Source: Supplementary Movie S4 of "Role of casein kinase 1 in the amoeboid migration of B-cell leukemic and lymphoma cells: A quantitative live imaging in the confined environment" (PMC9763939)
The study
The authors confine human B-cell leukemia and lymphoma cell lines between the bottom of a dish and a layer of agarose gel, film them live, and measure how they move, with and without inhibitors, chemokines or an adhesive coating.

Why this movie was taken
It is one of four representative movies, one per cell line, showing basic behaviour under confinement. The cells are MINO, a mantle cell lymphoma line; no inhibitor, chemokine or coating is mentioned for it. It is a single panel of transmitted light (bright-field, 40x objective) in grey, with no fluorescent marker. One frame was taken every 2 s for 80 frames, under 3 min in all; a clock is printed at top left. Scale bar 20 µm.

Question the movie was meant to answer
What shape do these cells take under confinement, what do their edges do, and do the cells change position over time?

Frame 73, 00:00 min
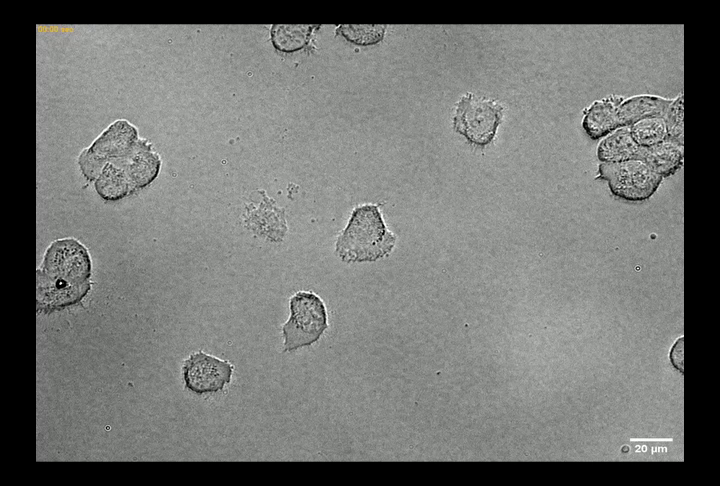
These MINO lymphoma cells are pressed between the dish and an agarose layer, and most have flattened into broad, irregular sheets, many about 20–30 µm across, instead of the compact spheres that B cells form in suspension. Several look polarised: one cell between the clusters spreads a fringed, fan-shaped margin from a narrower body, and a comma-shaped neighbour carries a smooth, thin lamella beside its granular body, which probably holds the nucleus. Others are more evenly rimmed with short spikes, probably filopodia, microvilli or retraction fibres. Some cells sit pressed together in clusters, so contact with neighbours may limit how freely they move. One faint, granular patch without a continuous border is probably a dead, collapsed cell or its remnants, although an extremely flattened cell is possible.

In other confined leukocytes, actin polymerisation pushes the front while myosin II contraction squeezes the rear and can drive blebs; friction against both surfaces can then move the cell with little specific adhesion. No inhibitor, chemokine or adhesive coating is mentioned here, so the movie probes baseline behaviour: whether these edges extend and retract, and whether that activity carries the cell body anywhere. A single frame shows shape and apparent polarity, but cannot yet show movement.

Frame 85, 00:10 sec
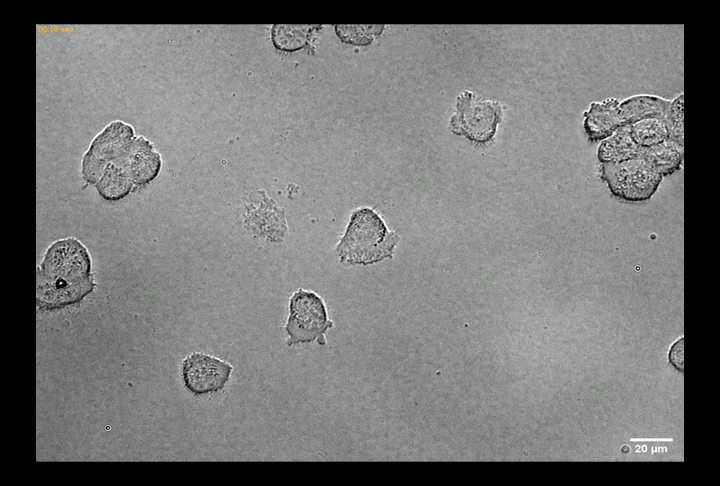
The MINO cells remodel their edges within seconds, while most cell bodies barely shift. The isolated cell near the large cluster turns a fairly even fringe into two separate lobes with a notch between them, while the spikes on its opposite side persist. Local actin-driven protrusion would explain this, though pressure-driven blebbing could contribute, and bright-field cannot separate them.

The comma-shaped cell draws in its pointed tip, fills its concave flank and pushes out small knobs along the opposite margin, so its earlier polarity was transient. A pointed projection on the large cluster also withdraws, so cells in contact still remodel their free edges.

The fan-shaped cell pulls in its narrow end as its broad margin advances, each by roughly 2 µm, while nearby debris stays put. This suggests a front at the fan and a contracting rear, probably through myosin II, but 10 s is too short to call it migration. The granular patch stays inert, favouring dead remnants.

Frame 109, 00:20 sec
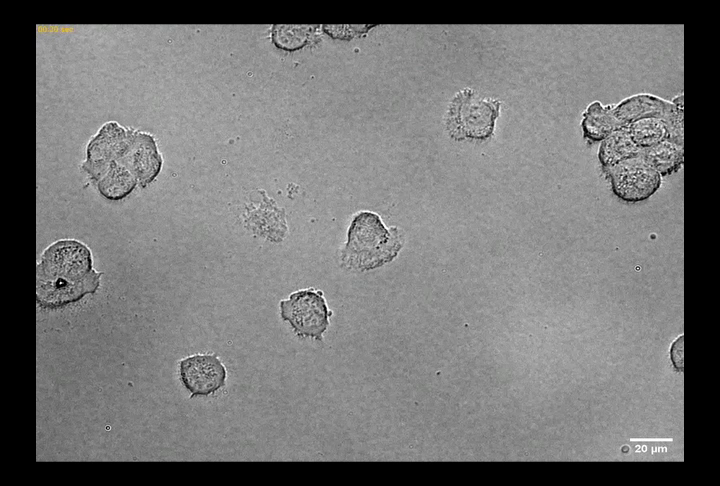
The MINO cells appear to be using fast, bleb-like protrusions alongside steadier fringed sheets. About 6 s into this 20 s interval, the former comma-shaped cell pops out a small, smooth, round knob free of granules on one flank. Within another 2 s it widens into a broad lobe, which holds for about 10 s. Its older smooth lamella shrinks, leaving spikes that are probably retraction fibres, so the cell has switched its protruding side. A cell in the smaller cluster pushes out a similar knob and takes it back within about 8 s. This speed and smoothness favour pressure-driven blebs followed by actin cortex regrowth, though bright-field cannot show the cortex.

The fan-shaped cell again advances its fringed margin by 2–3 µm and draws in its narrow end by about 2 µm, and its granular body follows, strengthening the case for directed displacement. The isolated cell fills its notch into a fringed sheet on one side. Elsewhere, the lowest cell of the large cluster and a lone cell round up as they pull in corners, probably by cortical contraction.

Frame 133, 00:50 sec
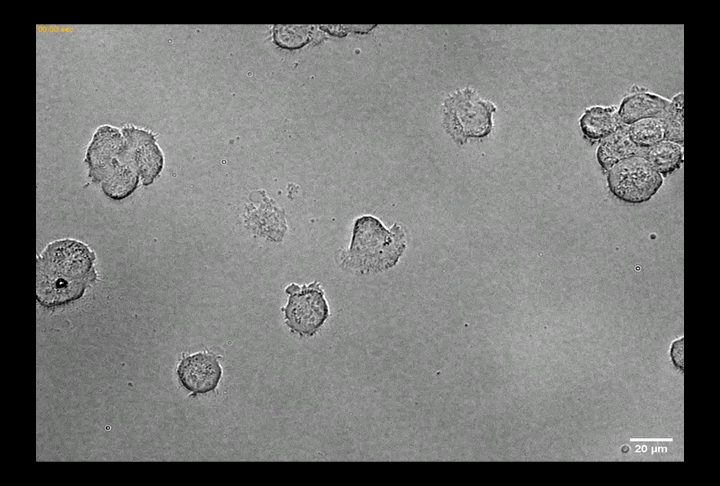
The MINO cells are sorting into two behaviours: a few keep a stable front and creep, while others round up and bleb in place. The former comma-shaped cell loses its broad lobe within 6–8 s, then enlarges small knobs on an adjacent margin into a row of blebs, while its granular body shifts by less than about 1 µm. Cortical contraction probably both rounds the cell and raises the pressure that feeds the blebs.

The fan-shaped cell keeps its pace, moving about 2 µm in 20 s, but begins to turn. Its original front edge advances only about 1 µm while the sheet extends about 2 µm toward one side, and its rear flank becomes smooth and straight, consistent with actomyosin tension. The isolated cell's fringe and body both shift about 2 µm toward its sheet, so its protrusion is probably productive.

In the pair at the field's edge, the upper cell raises a smooth knob about 4 µm long within 2 s and slowly flattens it, most likely a bleb. In the smaller cluster, clefts open between neighbours, suggesting weak or yielding contacts. A cell in the large cluster pushes out a frothy protrusion at its free edge.

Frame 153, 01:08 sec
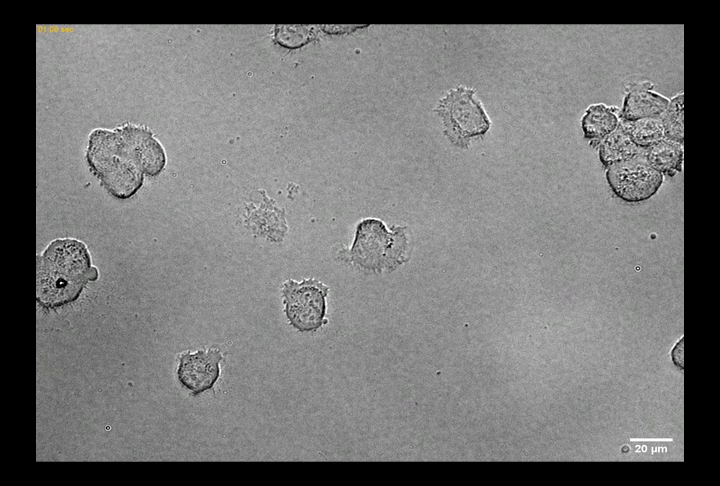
The MINO cells keep converting one type of edge into another, and more of them now pair a protruding margin with a retracting rear. The isolated cell shows this best: its fringe and smooth rear both shift a further 2–3 µm in the same direction, and the rear straightens, consistent with actin-driven advance and actomyosin contraction. The former comma-shaped cell merges its row of blebs into a spiky sheet while its opposite edge draws in about 2 µm and its granular body follows by about 1 µm, so its blebbing may lead to movement after all.

The fan-shaped cell pulls in its narrow end by 1–2 µm. Its original front edge no longer advances and the sheet spreads mainly sideways, but the granular body still moves about 2 µm into that sheet, so the cell both shortens and travels.

The upper cell of the pair near the field's edge pops out a smooth knob about 4–5 µm wide within 2–4 s, on a previously spiky flank, most likely a bleb. The large cluster's frothy protrusion widens into a thin sheet. In the smaller cluster, the upper cleft largely closes, so its opening was transient rather than lasting separation.

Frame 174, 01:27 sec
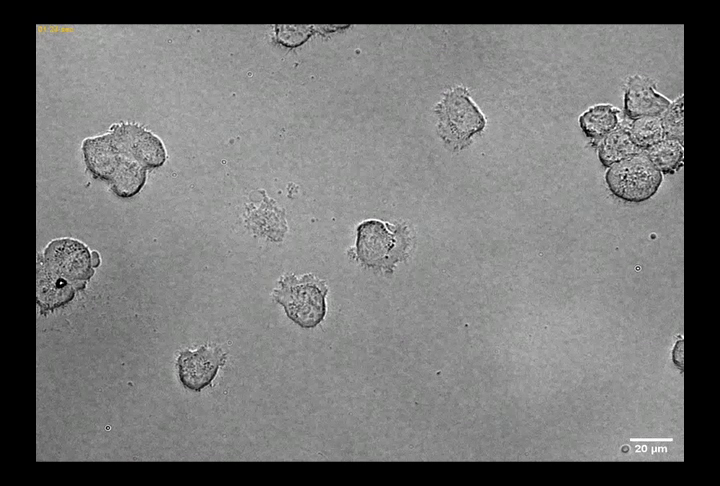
The MINO cells creep on steadily, with rears being drawn toward their protruding sides. The fan-shaped cell holds the trailing corner of its sheet still for about 10 s, then withdraws it by roughly 3 µm in the last 8 s, while its granular body shifts only 1–2 µm. Such a hold and release suggests that the corner was held by friction or weak adhesion until actomyosin tension pulled it in. The isolated cell's smooth rear advances about 2 µm while its front stays put, so the body moves into its existing sheet.

The former comma-shaped cell skews its spiky sheet to one side, extending it 4–5 µm, while its opposite end draws in and smooths. This strengthens the case that its blebbing phase led into polarised protrusion.

The paired cell holds its knob for about 10 s, flattens it, then raises another near where it first blebbed, consistent with repeated blebbing at weak stretches of cortex. In the large cluster, the top cell pushes its thin sheet a further 2–3 µm into free space while its rounded neighbour pulls away, leaving a visible gap, so contacts in clusters can give way. In the smaller cluster, a cleft deepens but the cells stay joined.

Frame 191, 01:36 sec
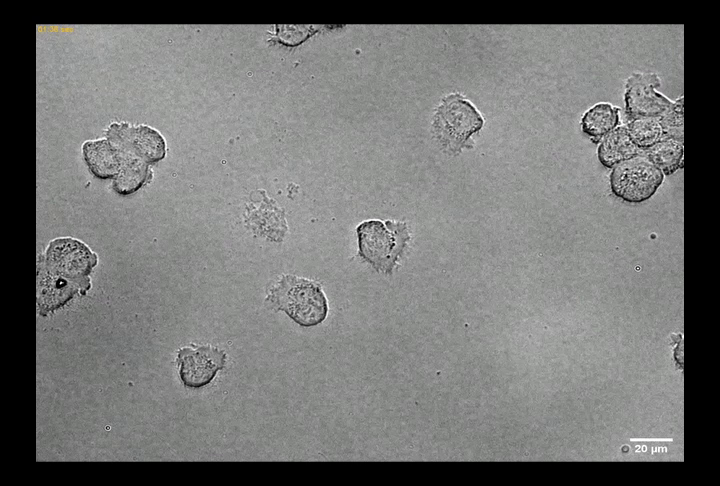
The MINO cells keep cycling between blebs and sheets, and some redirect their fronts. In the pair at the field's edge, the lower cell raises a smooth knob beside the cleft within about 2 s, then turns it into a smaller, ragged edge, consistent with a bleb rebuilt by actin and pulled back. Its neighbour's knob persists longer, then flattens.

The isolated cell starts to turn: it withdraws the fringe on one end by 3–4 µm, keeps extending the fringe at the other, and moves about 2 µm toward that end instead of along its earlier path. The former comma-shaped cell loses one corner of its spiky sheet and extends the other by about 3 µm while its body barely moves, so its front turns rather than carrying it forward. The fan-shaped cell clears the last of its trailing corner, about 2 µm, within 4 s, but its front also narrows and its body moves less than 1 µm. The lowest lone cell draws in its smooth rear by about 2 µm behind a fringe that holds, probably through actomyosin contraction. Clefts deepen in the smaller cluster without separation.

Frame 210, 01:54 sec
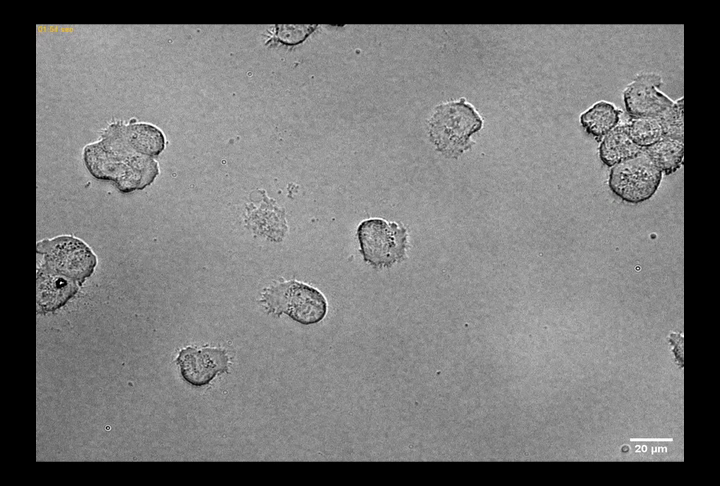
The MINO cells split further between productive polarity and collapse of the front. The former comma-shaped cell extends its fringed sheet about 3 µm while its smooth, rounded rear follows by only about 1 µm. A waist forms between sheet and body, probably because the granular body, which likely holds the nucleus, lags behind the thin front. The fan-shaped cell does the opposite: it draws in the pointed corner of its spiky sheet by roughly 3 µm and rounds up with short spikes while its body stays put, so that front was not committed.

The isolated cell near the large cluster shifts its fringe and opposite edge together by about 2 µm along its new direction, so its turn produces real displacement.

In the smaller cluster, the lower cell spreads about 3 µm outward and the cleft beside it becomes shallower, so the earlier deepening was reversible. In the edge pair, the lower cell takes back its ragged knob while the upper cell's flattened flank swells into a broad, smooth bulge, which may be a wide bleb or a relaxing stretch of the whole flank.

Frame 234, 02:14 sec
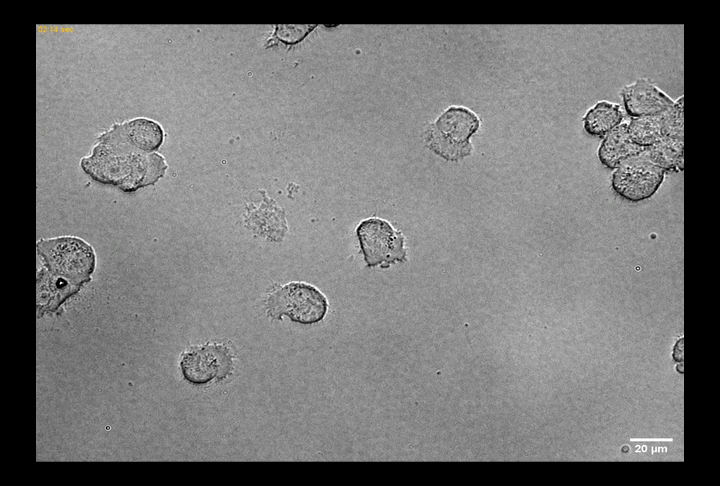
The MINO cells now separate more clearly into a compact, granular body and a thin leading sheet. In the isolated cell near the large cluster, the edge opposite the fringe draws in about 3 µm while the fringe gains only about 1 µm, leaving a rounded body behind a waist. Actomyosin contraction at the rear, with the nucleus resisting deformation, would explain this. The lowest lone cell makes a clearer step: its sheet and its rear each advance roughly 2 µm. The former comma-shaped cell does the reverse, losing about 3 µm of fringe without its rear advancing, so its earlier productive polarity was not sustained. In the large cluster, the top cell's thin sheet begins to draw back, by about 2 µm.

The edge pair gives the cleanest bleb so far. A smooth, granule-free knob about 5 µm wide pops out beside the cleft within 2 s, holds for several seconds, then is reabsorbed within about 14 s, consistent with pressure-driven inflation followed by cortex regrowth and contraction. Other cell types are described as taking 1–2 min to retract a bleb [PMC4632591], so this one is quick.

In the smaller cluster, a cell spreads a thin margin outward by about 3 µm but stays joined to its neighbours.

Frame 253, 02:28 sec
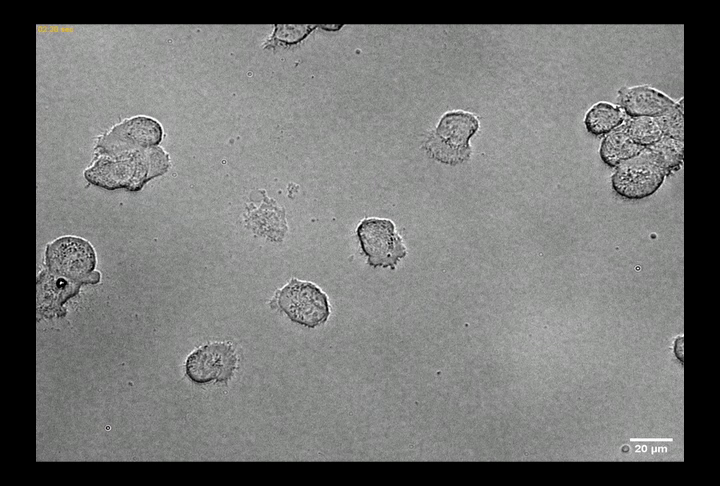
The MINO cells continue to split between sustained creeping and contractile rounding. The lowest lone cell repeats its step, with its sheet and smooth rear each advancing about 2 µm, and the isolated cell near the large cluster also shifts both edges by about 2 µm. In both, protrusion and rear contraction now stay coupled, whereas the former comma-shaped cell pulls in most of its fringe and rounds up with little body movement, so its front has collapsed. The large cluster's top cell also loses most of its thin sheet and flattens back along its neighbours.

In the edge pair, the upper cell progressively rounds and draws in one flank, then a smooth knob pops out beside the cleft within 2 s and widens to about 6 µm over the next 2 s. That order fits cortical contraction raising pressure before a bleb forms; its return near the earlier site suggests persistent local weakness.

In the smaller cluster, a cleft opens from one side between an upper and a lower tier of cells. The faint granular patch stays inert, and the small, round vesicle at its margin is unchanged since the start, which favours dead remnants over a living, contractile cell.

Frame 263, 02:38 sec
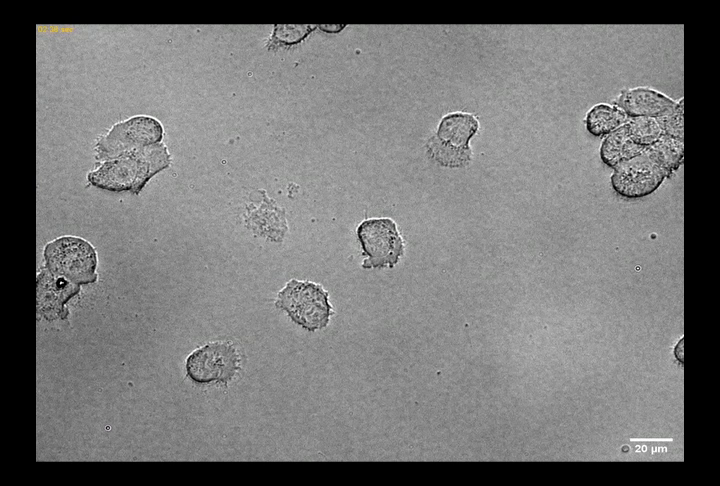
The MINO cells end the movie still able to reassign front and rear. The former comma-shaped cell, whose front had collapsed, now withdraws about 2 µm of its remaining fringe and grows spikes along its formerly smooth rear, while its outline shifts about 1–2 µm that way. This suggests a reversal of polarity, with actin protrusion resuming where contraction had dominated, though so small a step is only a beginning. The fan-shaped cell pushes out a smooth knob at one corner within about 2 s, roughly 3 µm long beside a concave flank, with little body movement; its speed favours a bleb.

In the edge pair, the smooth knob lasts most of the interval, then merges into a bulging flank with a small pointed corner, so the bleb was at least partly absorbed into the cell outline.

In the smaller cluster, the lower cell's notched flank becomes straight and taut, probably under cortical tension, and the cleft between the two tiers deepens. In the large cluster, the top cell's spiky margin nearly closes the gap to its rounded neighbour. The lowest lone cell and the isolated cell creep only about 1 µm, so edges remain far busier than bodies.

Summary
Confined MINO cells probably move by coupling actin-driven sheets at the front to actomyosin contraction at the rear, while raised cortical pressure drives blebs. Bright-field shows the edges but none of these molecules. At 00:00 most cells were flattened and spiky or fringed. By 00:50 the comma-shaped cell had rounded up and formed blebs, and by 01:24 a fringed sheet occupied that side. It showed a side-facing front at 02:14, then lost it and grew spikes at its former rear by 02:38. The fan-shaped cell turned sideways around 00:50 and kept advancing until about 01:24, then lost its broad front and stalled. The isolated cell crept throughout at about 0.1 µm/s, turned its front by roughly a quarter turn after 01:24, and had separated a granular body from a thin sheet by 02:14. The lowest lone cell rounded by 00:50, then stepped sideways. The smaller cluster reshaped while staying joined; in the large cluster a rounded cell drew away from its top neighbour by 01:24, and the gap had nearly closed by 02:38. The granular patch, with a small round vesicle at its margin, stayed inert from start to end.

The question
The movie answers this clearly for shape and edges, and partly for movement. The cells take broad, irregular, changing shapes, from fringed fans to rounded bodies. Their edges extend and withdraw spikes, sheets and bleb-like knobs within seconds (00:50, 01:24, 02:14), and the clearest knobs rise in 2 s or less. Position changes vary: between 00:00 and 02:38 the isolated cell's outline centre shifts about 14 µm (its granular body about 9 µm) and the fan-shaped cell's 7–8 µm. The former comma-shaped cell's outline shifts about 8 µm, but its body only about 4 µm because much of this is lamella withdrawal; the lowest cell's outline shifts about 5 µm net. The large cluster's position changes little, although its top cell pushes a sheet outward until about 01:38 and retracts it by 02:38. Under three minutes and few free cells cannot establish persistence or typical speed.

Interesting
1. The former comma-shaped cell replaces blebs with a fringed sheet on the same side (00:50 to 01:24). Blebs may prepare a site for actin protrusion, or one contractile phase may simply end. Moderately sure of the sequence, unsure of the cause. Test with LifeAct and myosin reporters, plus Arp2/3 or myosin II inhibition.

2. The isolated cell turns its front by about 80° (01:24 to 02:14) without slowing, and forms a waist between body and sheet (02:14, 02:38). One part of the fringe may outcompete another for actin, with the nucleus lagging behind; or a contractile ring may form at the waist. Sure of the turn and shape; the nucleus is inferred. Test with a nuclear dye, actin and myosin imaging, and altered lamin levels or gel stiffness.

3. The smaller cluster changes from a lobed group to two tiers split by a cleft, without separating (00:00, 01:24, 02:38), while a gap opens in the large cluster. Contacts may yield and sometimes break, or confinement may merely trap neighbours. Sure of the reshaping, unsure about adhesion. Test with membrane labels, adhesion-blocking antibodies or calcium chelation, and longer movies.

